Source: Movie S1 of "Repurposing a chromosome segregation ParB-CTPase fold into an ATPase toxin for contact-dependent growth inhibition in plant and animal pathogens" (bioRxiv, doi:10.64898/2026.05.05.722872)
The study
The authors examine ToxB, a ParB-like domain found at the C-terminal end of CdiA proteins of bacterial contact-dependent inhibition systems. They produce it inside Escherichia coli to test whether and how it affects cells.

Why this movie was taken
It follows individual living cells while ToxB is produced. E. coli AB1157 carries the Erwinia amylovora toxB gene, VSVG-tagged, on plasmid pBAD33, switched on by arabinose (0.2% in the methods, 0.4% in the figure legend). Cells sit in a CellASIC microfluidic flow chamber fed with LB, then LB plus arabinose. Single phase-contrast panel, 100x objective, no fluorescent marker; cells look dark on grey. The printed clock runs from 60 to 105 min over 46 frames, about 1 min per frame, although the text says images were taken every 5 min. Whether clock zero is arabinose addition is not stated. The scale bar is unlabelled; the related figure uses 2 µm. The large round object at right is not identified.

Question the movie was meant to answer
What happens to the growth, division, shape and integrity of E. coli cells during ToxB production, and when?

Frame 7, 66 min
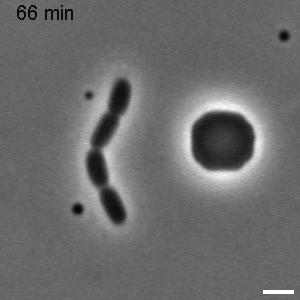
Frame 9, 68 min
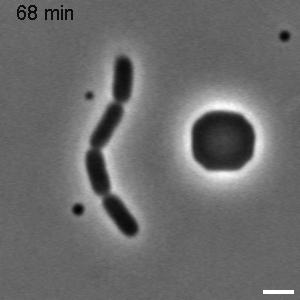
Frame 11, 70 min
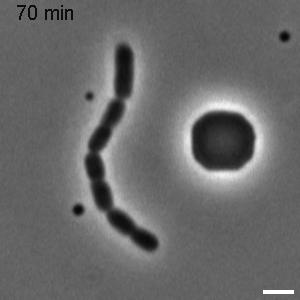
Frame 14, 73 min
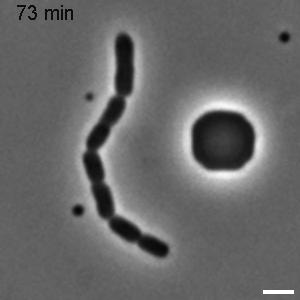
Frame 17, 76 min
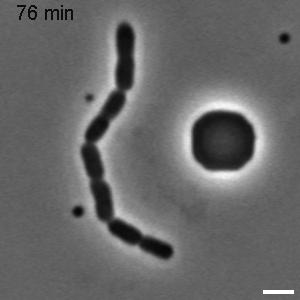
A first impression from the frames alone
Second-round clefts stop narrowing while the cells still lengthen. Frames: the second-round waists appear at 69-70 min and then stay near 0.7-0.8 µm (notes, assuming the 2 µm bar) to 76 min, while the third pair still gains about 13%. The first-round cleft closed to about 0.5 µm within a frame or two. Knowledge: outward cleft narrowing needs septal wall synthesis, septal splitting and outer-membrane constriction. Inference: ToxB, or the stress it causes, may hit late constriction or daughter separation before bulk growth. Early divisome assembly is evidently still possible, because new waists form. This differs from the long smooth filaments expected of an FtsZ block.

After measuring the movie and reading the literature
Division waists freeze half-closed in poisoned bacterial chains
In E. coli making the toxin ToxB, 5 of 8 tracked new division waists stopped narrowing part-way (3 of 4 in this movie, 2 of 2 in a second, 0 of 2 in a third) as growth slowed, while some of those cells still lengthened; the cause is untested.

No uninduced or inactive-toxin movie is supplied, so whether ToxB causes what follows cannot be tested here.

A rod-shaped E. coli cell divides by drawing in a waist. In this movie the first round of waists closes quickly: the lower one falls from 0.87 to 0.17 µm in two frames. In the second round, 3 of 4 waists narrow until about frame 11 and then stay near 0.66, 0.62 and 0.59 µm to frame 22. Pair 4 narrows slightly more at first, and the fourth waist, in the top cell, goes on narrowing. Three thresholds agree and fixed objects in the field stay steady, so the freeze is real.

The contrast with growth is only partly right. Of the three cells with frozen waists, two lengthen (33% and 18%) and one does not (2.6%). Growth of the whole chain falls in the same frames, from 0.123 to 0.031 per frame, although it had been only 0.057 in frames 1-5. The printed clock is wrong: Figure 6A gives five minutes per frame, so the measured stall lasts about 30 minutes.

Other movies are mixed. In S3 both waists freeze at 0.8-0.9 µm while the cell gains about 7% before a step in the images. In S2 neither of two waists freezes, and they close although that chain grows about as slowly, per frame, as this one does during its freeze. Slow growth alone therefore does not explain the stop. Over the three wild-type movies, 5 of 8 tracked waists freeze. S4, a toxic mutant, was only viewed.

Did the septa close inside? In pairs 3 and 4 the halves lose their contents 25 and 20 minutes apart; in pair 2 and the top pair they fade together. This suggests sealing at 2 of 5 frozen waists. At the left waist of S3 the DNA label later crosses, so that one was open, although both S3 waists had a DNA gap when they froze. Sealing is therefore not general, and it is inferred, since no membrane marker was imaged.

The preprint reports elongation and chaining, and Figures 6A and S4D show the waists, but no measurement of them was found. It reports early oxidative and envelope stress with late ATP loss. A septum under a shallow outer waist is known from amidase-activator mutants.

Verdict: a real but variable stall of waists during intoxication, most likely part of a wider decline of envelope growth (about 45%); a specific late-division defect remains possible (about 25%). Cause and mechanism are untested.

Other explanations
(1) Specific block of late constriction or daughter separation (reader's idea): about 25%. For: pair 3 lengthens 33% at a static waist; S2 shows that slow growth need not stop narrowing. Against: chain growth falls in the same frames, pair 2 stops growing, top waist still narrows, S2 waists close.
(2) DNA trapped in the waist: about 12%. For: in S3 HU-GFP rises at the left waist from about frame 18 and spans it later, so that waist stays open. Against: at plateau onset (frame 15) both S3 waists have a GFP minimum, 62-67 against flanks of 218-246, in a saturating overlay. No DNA label exists in S1, so untested there.
(3) Septum finished normally, only splitting slow, with optical blur giving a constant width: about 10%. For: old junctions also persist at 0.3-0.5 µm. Against: frozen waists are wider and darker than these, and the lower first-round waist closed in two frames.
(4) Focus or threshold artefact: under 3%.
(5) Chamber starvation or phototoxicity: about 5%, cannot be excluded without an uninduced movie.

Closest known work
Nearest opened: PMC9519445 (passages). Same: in normal E. coli the inner membrane leads the outer, and without EnvC and NlpD a near-complete septum forms with little outer invagination, so a shallow waist over a septum is a known state. Different: mutants and cryo-ET, no toxin. Left as new: only that waists become static part-way during ToxB production (5 of 8 tracked), with residual lengthening in some cells.
Source preprint (opened in passages): chaining and elongation, waists not quantified.
Not opened, abstracts seen: PMC4458516, PMC7066135 (Tol-Pal/CpoB and outer-membrane constriction); PMC5810288 (2,4-D arrests division, FtsZ relocalises); PMC12440217 (daughter separation); PMC7858069, PMC3585180 (CDI toxins).
Title only: Yakhnina & Bernhardt 2020, Tol-Pal and peptidoglycan-cleaving enzymes, in the preprint's reference list; not found by search.

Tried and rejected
Rejected: focus or threshold artefact; complete constriction block (top cell); stall with growth unchanged; printed clock as real time. Disfavoured: trapped DNA as the initial cause in S3. Weakened: slow growth alone, because S2 closes its waists at a similar growth per frame. Not done: other S2 chains and all S4 waists were not measured; S4 is a toxic mutant and no negative control. Early growth in S1 is uneven, so the size of the drop depends on the baseline.

